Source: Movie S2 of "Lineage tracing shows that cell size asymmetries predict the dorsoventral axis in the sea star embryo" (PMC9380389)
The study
The authors film early embryos of two sea star species and, for comparison, a sea urchin, and measure the volume of individual blastomeres. They also use lineage tracing and micromanipulation to test whether cell size is related to the body axes.

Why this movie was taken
It is the example of live imaging for the sea star Patiria miniata; companion movies show the other two species. Immature oocytes were injected with mRNA for a membrane-bound fluorescent protein (mYFP, yellow) and a tagged histone marking nuclei (H2B-RFP, cyan), incubated overnight at 16°C, then activated and fertilized. The embryo is otherwise unmanipulated. Single panel, 3D rendering of live confocal data (20x objective, 16°C); lateral view, animal side on top. Imaging was started at the 2-cell stage. The printed clock runs from 00:00 to 01:00, probably hours:minutes, over 21 frames (about 3 min apart if evenly spaced). Scale bar 20 µm.

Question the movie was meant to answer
How does the embryo divide during early cleavage, and how do the sizes of its blastomeres compare?

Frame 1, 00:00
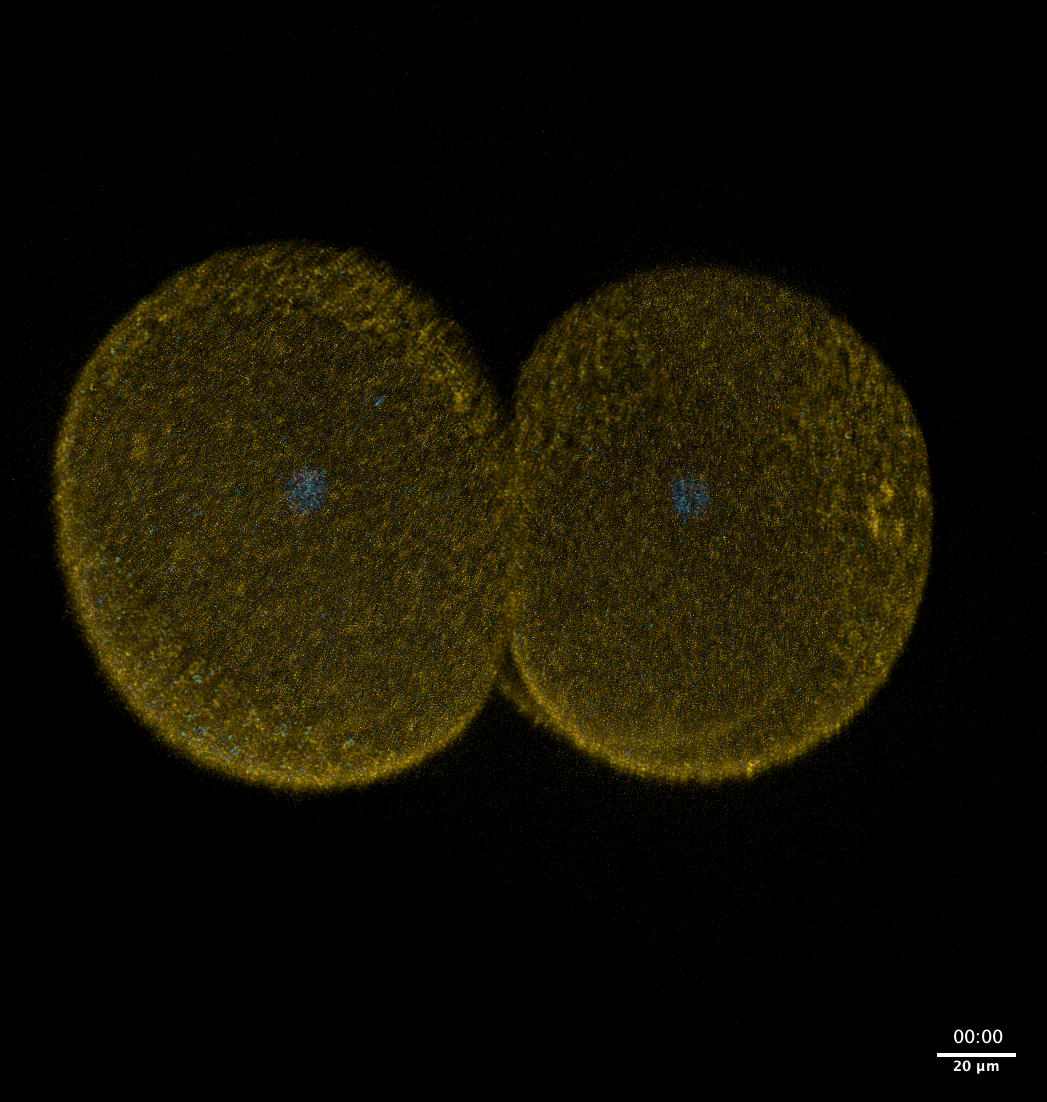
This *Patiria miniata* embryo, recorded from the two-cell stage and said to be animal side up, shows two large, yolky blastomeres holding the maternal proteins and mRNAs for the next cycles. Cleavage partitions this cytoplasm without growth: Cdk1–cyclin drives each mitosis, the spindle's position sets the cutting plane, and an actomyosin ring pinches the cell, so an off-centre spindle would give unequal daughters. In echinoderms generally, the first two divisions run along the animal–vegetal axis and the third crosses it. The experiment asks how evenly volume is shared. Membrane mYFP outlines each cell, and H2B-RFP reports chromatin.

The two rounded cells, each with one nucleus, meet along a contact about 70 µm long. Deep clefts at its edges suggest that cortical tension still outweighs adhesion. H2B fills a compact, roundish patch about 10 µm across in each cell, with no separated chromosome sets, so both are probably in interphase or approaching mitosis. Both nuclei lie near the cell centre, slightly toward the animal side. The left blastomere looks modestly larger in outline.

A second curved edge runs behind the right cell and past the contact. It could be that cell's own deeper surface or another blastomere behind it. Confocal imaging in these species reaches only about half of a sea star embryo (PMC9521734), so two visible cells need not be the whole embryo, and their outlines cannot give volumes.

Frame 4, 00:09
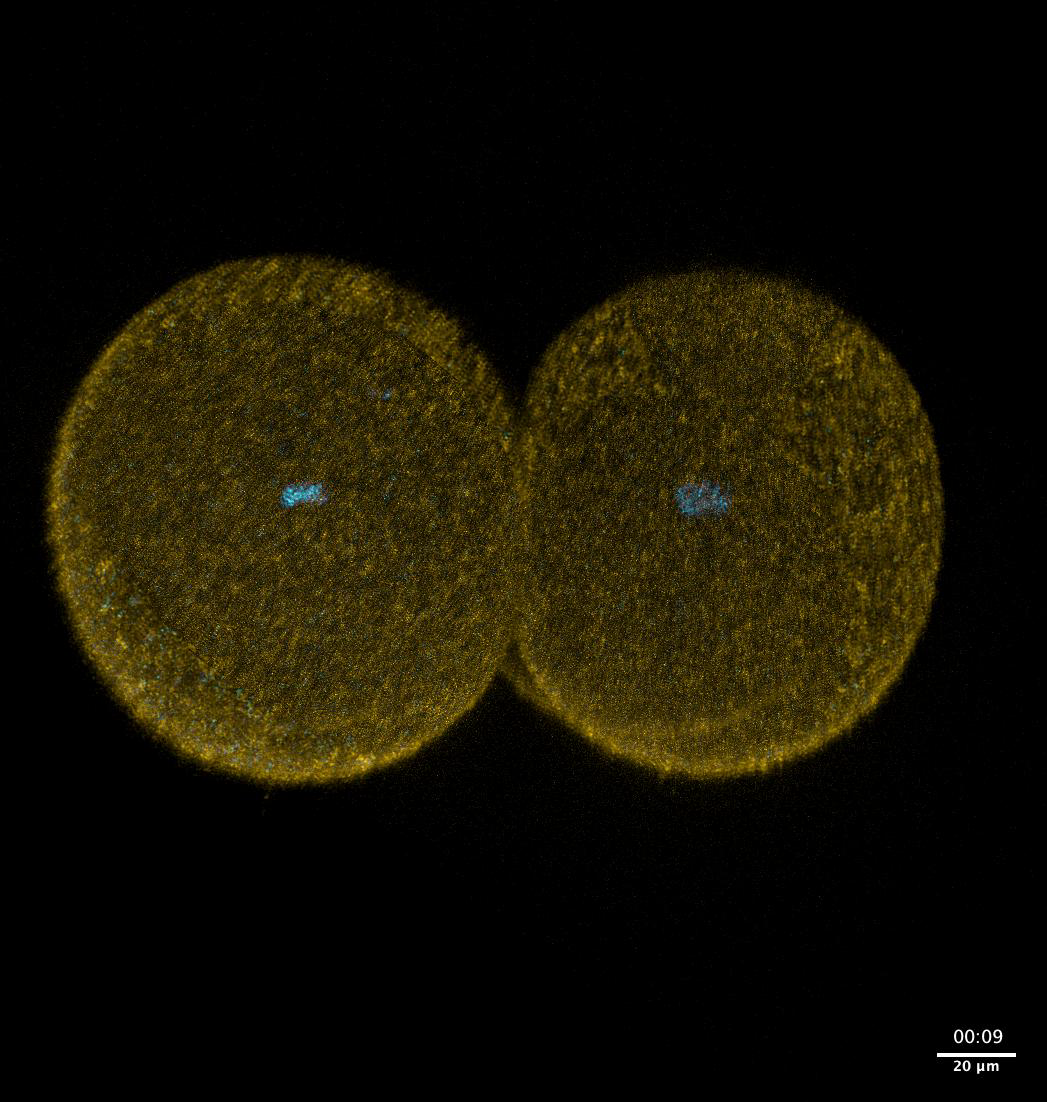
Both visible blastomeres have entered mitosis. H2B patches first enlarge to about 13 µm as the nuclei swell, then by 00:09 the left cell's chromatin has gathered into a dense bar about 11 by 6 µm. This is most likely prometaphase or metaphase: Cdk1–cyclin has probably driven condensation and nuclear envelope breakdown, letting spindle microtubules align the chromosomes. The right cell's chromatin is also elongated but broader and looser, so it may lag slightly, or its plate may be tilted.

The cells change shape very little: the pair widens by about 4 µm, while its height fluctuates by as much from frame to frame and the contact stays about the same length. Mitotic rounding is therefore weak here, perhaps because these loosely joined cells are already rounded. Neither cell has furrowed.

If the left bar is an edge-on plate, its spindle runs along the stated animal–vegetal direction, which would be unexpected for a meridional second cleavage but normal for a third. Since the spindle itself is unlabelled, anaphase will test this. The chromatin remains close to mid-cell, so nothing yet predicts strongly unequal daughters.

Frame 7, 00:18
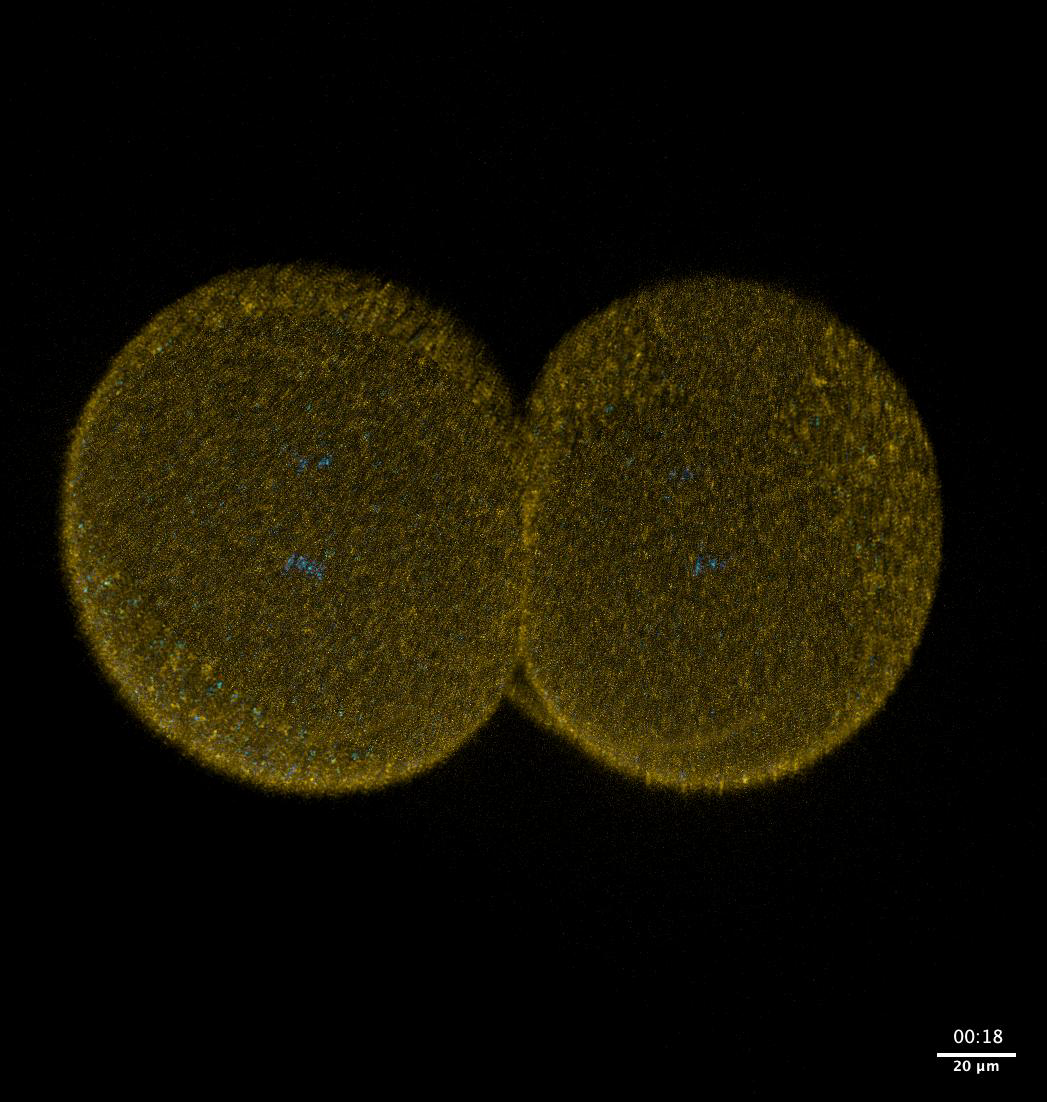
Both visible blastomeres have entered anaphase, and the left one started slightly earlier. By 00:12 each cell holds a compact, edge-on metaphase plate. At 00:15 the left cell's H2B has broadened along the spindle axis as sister chromatids begin to part, while the right plate is still tight. By 00:18 both cells have two chromatin sets, about 26 µm apart on the left and 23–24 µm on the right. APC/C has probably triggered cohesin cleavage and cyclin destruction, and shortening kinetochore fibres plus spindle elongation would explain such fast separation.

The sets part roughly parallel to the cell contact, confirming the spindle direction suspected earlier. If the animal side is up, this cleavage will cut across the animal–vegetal axis, as a third cleavage does. These may then be the front two cells of a four-cell embryo, with the second edge behind the right cell marking one of the others. In the companion sea urchin movie, the second division runs in depth and leaves two cells in view before vertical spindles appear. A second cleavage seen from a pole would also fit.

Neither cell furrows yet. Each spindle's midpoint lies a few micrometres animal of mid-cell, so the daughters should be similar, perhaps with slightly larger lower cells.

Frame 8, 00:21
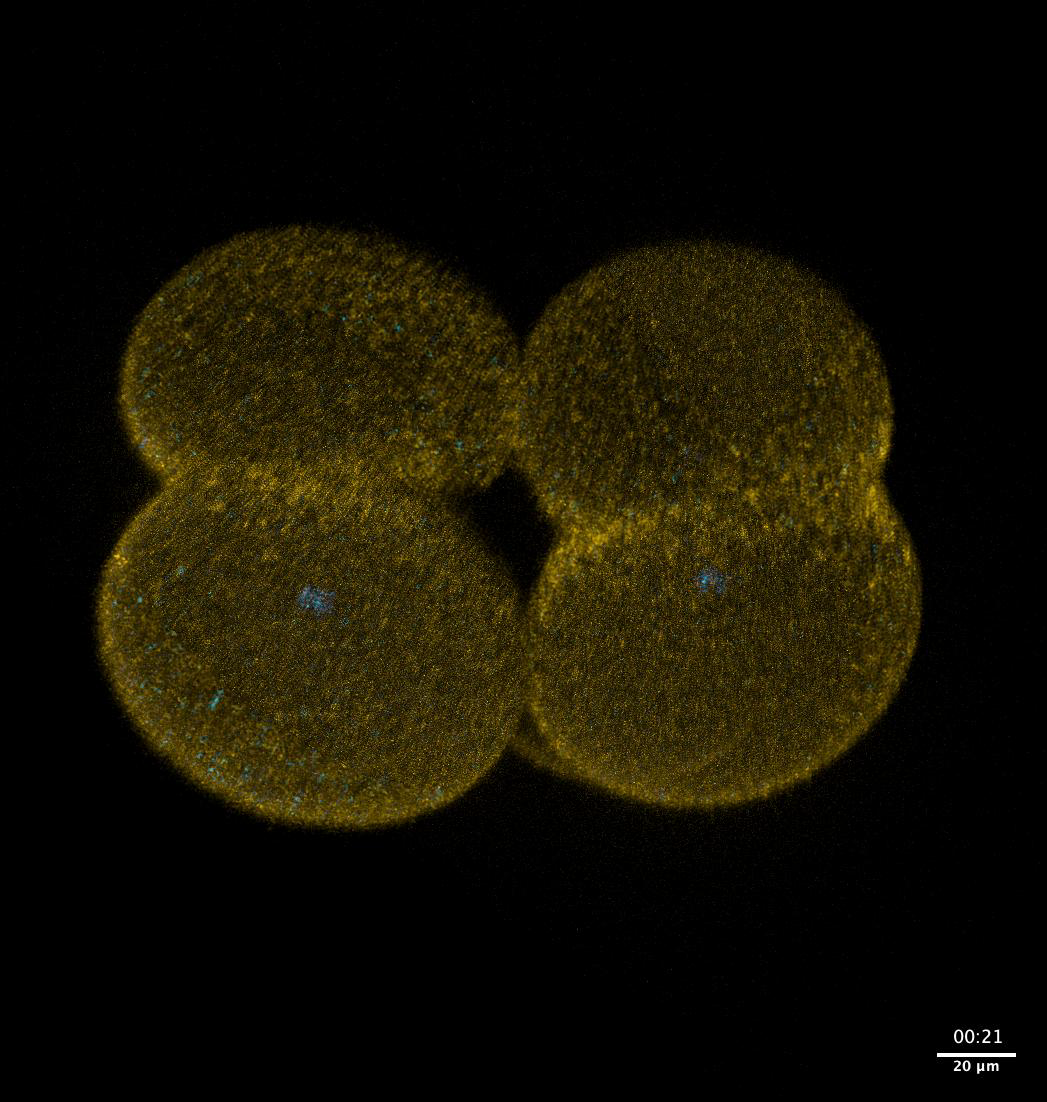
Both visible blastomeres have passed from anaphase into cytokinesis, putting four cells in view within one frame interval. The spindle midzone and asters probably activated RhoA across each cell's middle, and an actomyosin ring then drew the cortex inward. Each furrow runs between the two chromatin sets seen at 00:18. Furrowing also cuts in from the contact side, helping open a gap about 30 µm long where the four cells meet. Each dividing cell lengthens along its spindle while the pair narrows by about 14 µm. Abscission can't be judged here.

In the lower daughters, H2B has become rounder and moved away from the furrow, by about 9 µm on the left and 4 µm on the right, consistent with telophase and nuclear reassembly. The upper chromatin probably lies outside the rendered depth.

The lower cells look larger, as the slightly animal spindle midpoints would predict, but a tilted cleavage plane could also cause this. If animal is up, two animal and two vegetal cells now form the front of an eight-cell embryo; a complete four-cell embryo viewed near a pole would look similar, so the stage and axis remain uncertain.

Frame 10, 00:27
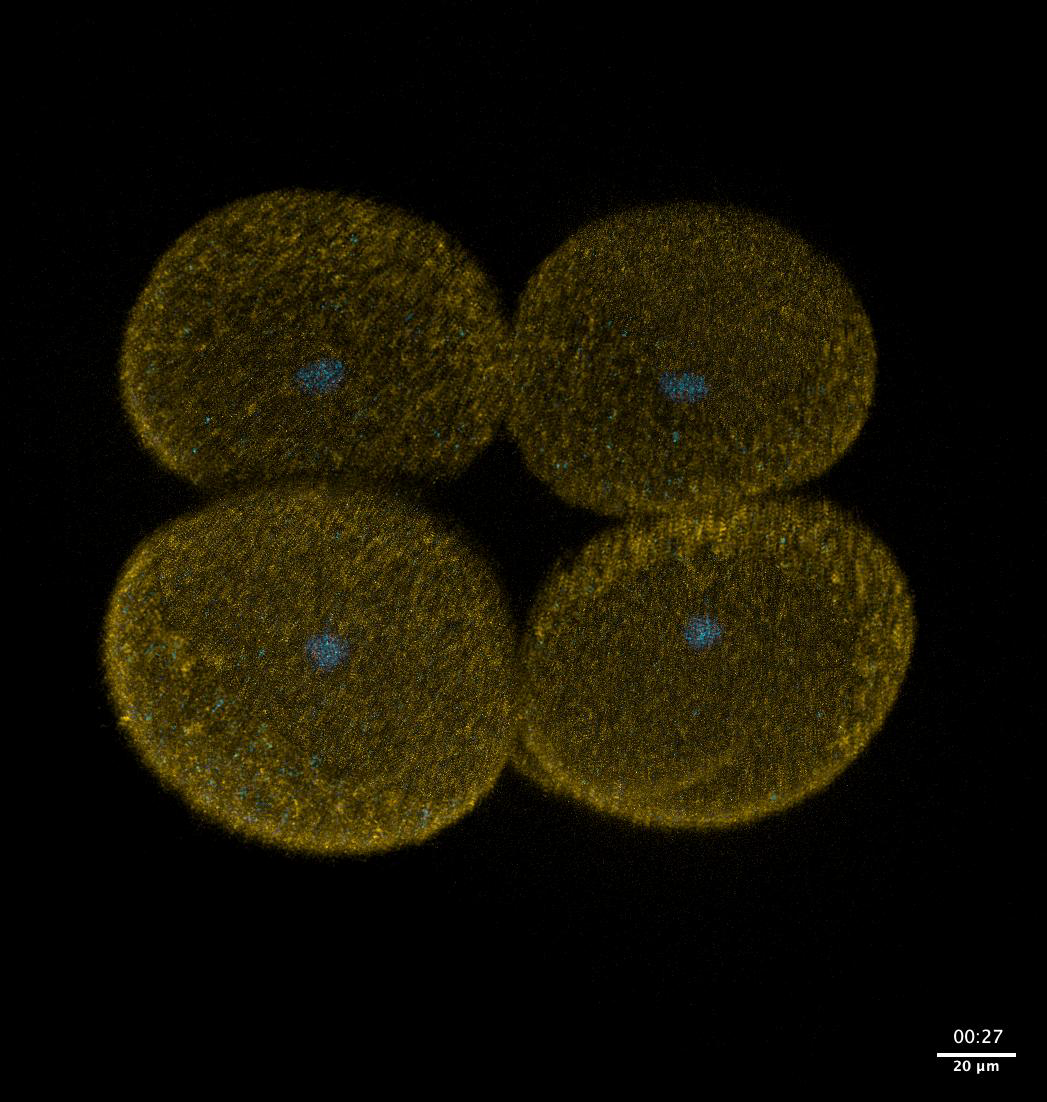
The four visible blastomeres are finishing this division: cytokinesis rounds them up while their nuclei reassemble and move toward the cell centres. H2B in the lower daughters travels another 13 µm or so from the furrow, at about 2 µm/min, and compact chromatin becomes rounder patches about 10 µm across. Sister nuclei are now 60–70 µm apart, too far for anaphase separation alone. Telophase asters, pulled by cytoplasmic dynein in other large embryos, probably carry them. The nuclei still lie about 6–9 µm off-centre toward their sisters. The upper ones come into view from 00:24, supporting the idea that they were out of the rendered depth.

Sister cells also draw apart: the broad furrow zones become narrow clefts, the embryo lengthens by about 15 µm, and the central gap widens. Sea star blastomeres adhere only loosely at first, with fluid passing between the inside and outside of the embryo (PMC9521734), so this gap is an early, open blastocoel space. The lower cells still look somewhat larger, but the outlines give no volumes.

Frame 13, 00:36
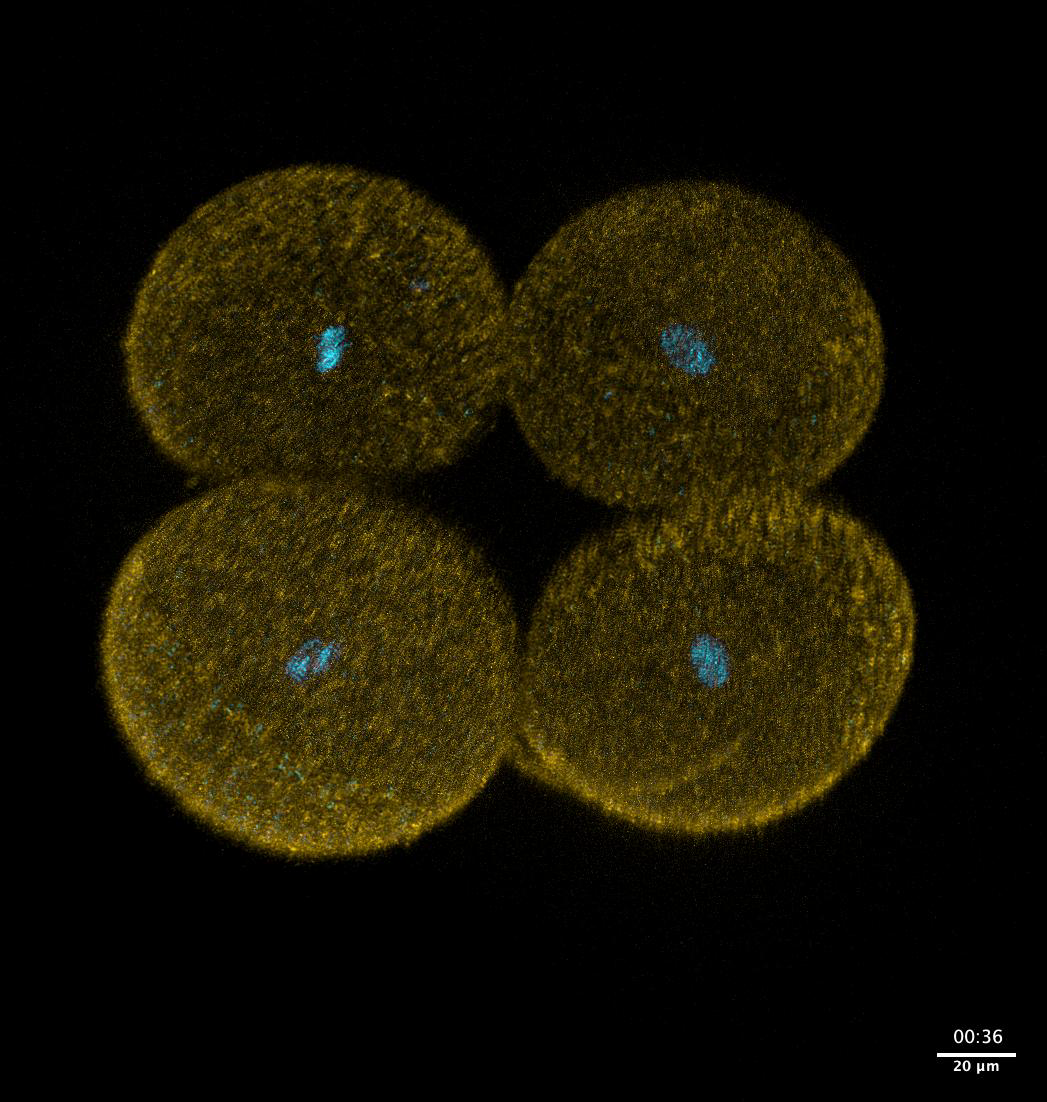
The four visible blastomeres have gone through a brief interphase and entered their next mitosis. Until 00:33 their nuclei keep moving away from their sisters, reaching 85–90 µm apart. All four become nearly centred, fitting aster-driven centring. H2B fills rounder patches about 12 µm across, as nuclei import protein and presumably replicate DNA.

By 00:36 chromatin has condensed, probably under rising Cdk1–cyclin. The upper left cell leads, with a dense bar about 11 by 7 µm that looks like a nearly edge-on metaphase plate. Its neighbours hold looser, elongated chromatin. The lower left shows two parallel streaks, either a tilted prometaphase ring or the first sister separation. All four sets shift back 2–6 µm toward their sisters, perhaps as spindles replace the interphase asters. Metaphase returns about 24 minutes after the last, suggesting a cycle without long gap phases.

The upper left bar implies a spindle roughly perpendicular to the previous one; the other tilts remain unclear. No cell furrows. The lower daughters have larger outlines than their upper sisters, by about 30% on the left and 10% on the right, so the last division may have been modestly unequal; depth and tilt prevent a volume measurement.

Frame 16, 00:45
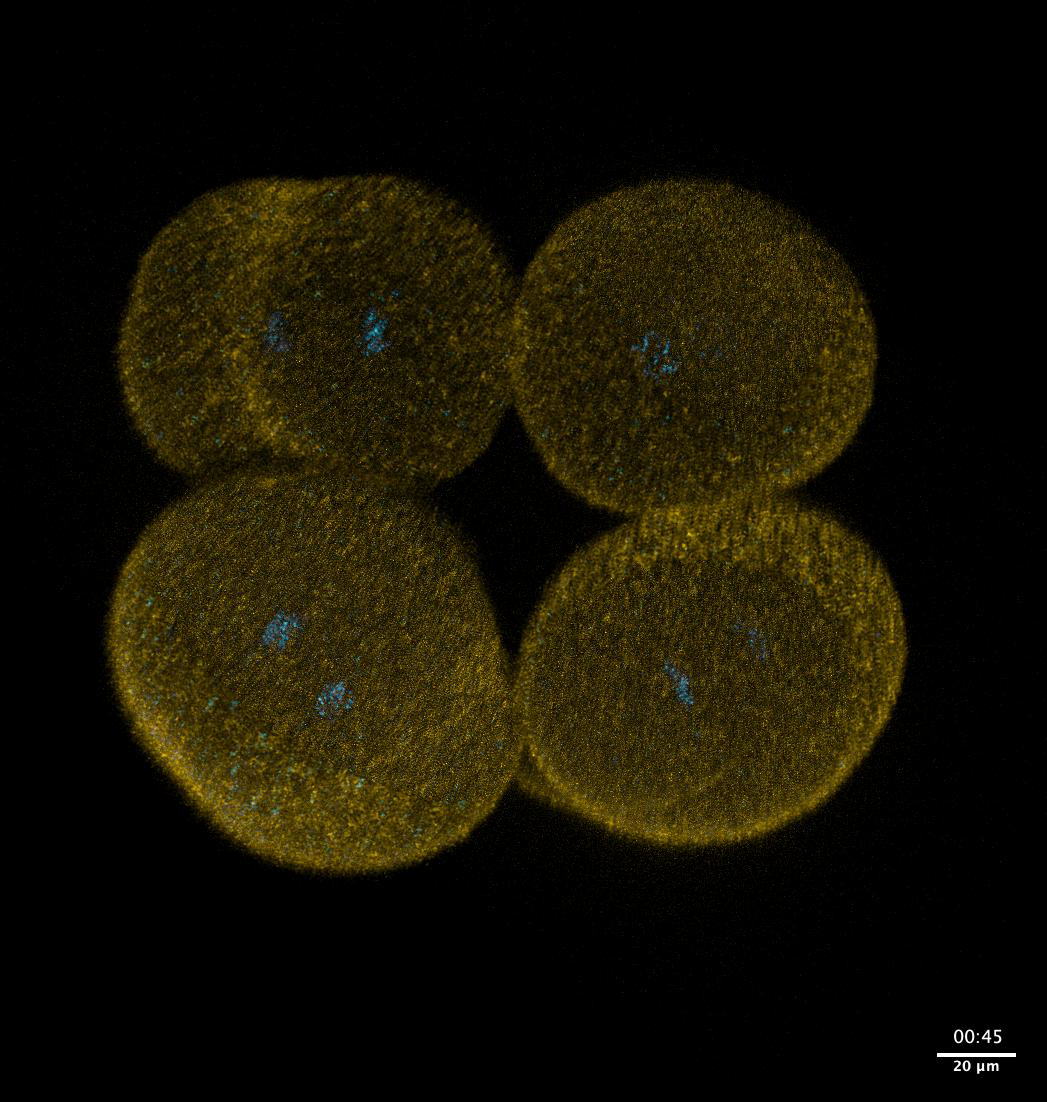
The four visible blastomeres are carrying their second filmed division into anaphase, with the two descendants of the left starting cell ahead. In the upper left, sister chromatids are about 10–12 µm apart by 00:42 and 24 µm by 00:45, when a membrane fold and a notch between them show that RhoA-driven furrowing has probably begun. In the lower left, the two streaks stay together at 00:39, as a tilted plate, then broaden along the spindle at 00:42 as separation starts, and reach about 22 µm by 00:45, while the sides flatten across the spindle. The lower right cell holds a tight plate until 00:42, then separates its sets by about 22 µm in one interval. The left cell also led the previous anaphase, so its small timing lead may be inherited.

The upper right cell shows an open ring of chromosomes, a spindle viewed nearly end-on. A faint second cluster about 14 µm to its side at 00:45 is probably the deeper sister set.

The visible spindles differ in direction, and one set is dimmer in two cells, suggesting tilt into depth. Parallel spindles would be expected if four cells were making an equatorial third cleavage; varied ones fit a fourth cleavage better, although loosely held cells could also turn. Midpoints near mid-cell predict broadly similar daughters.

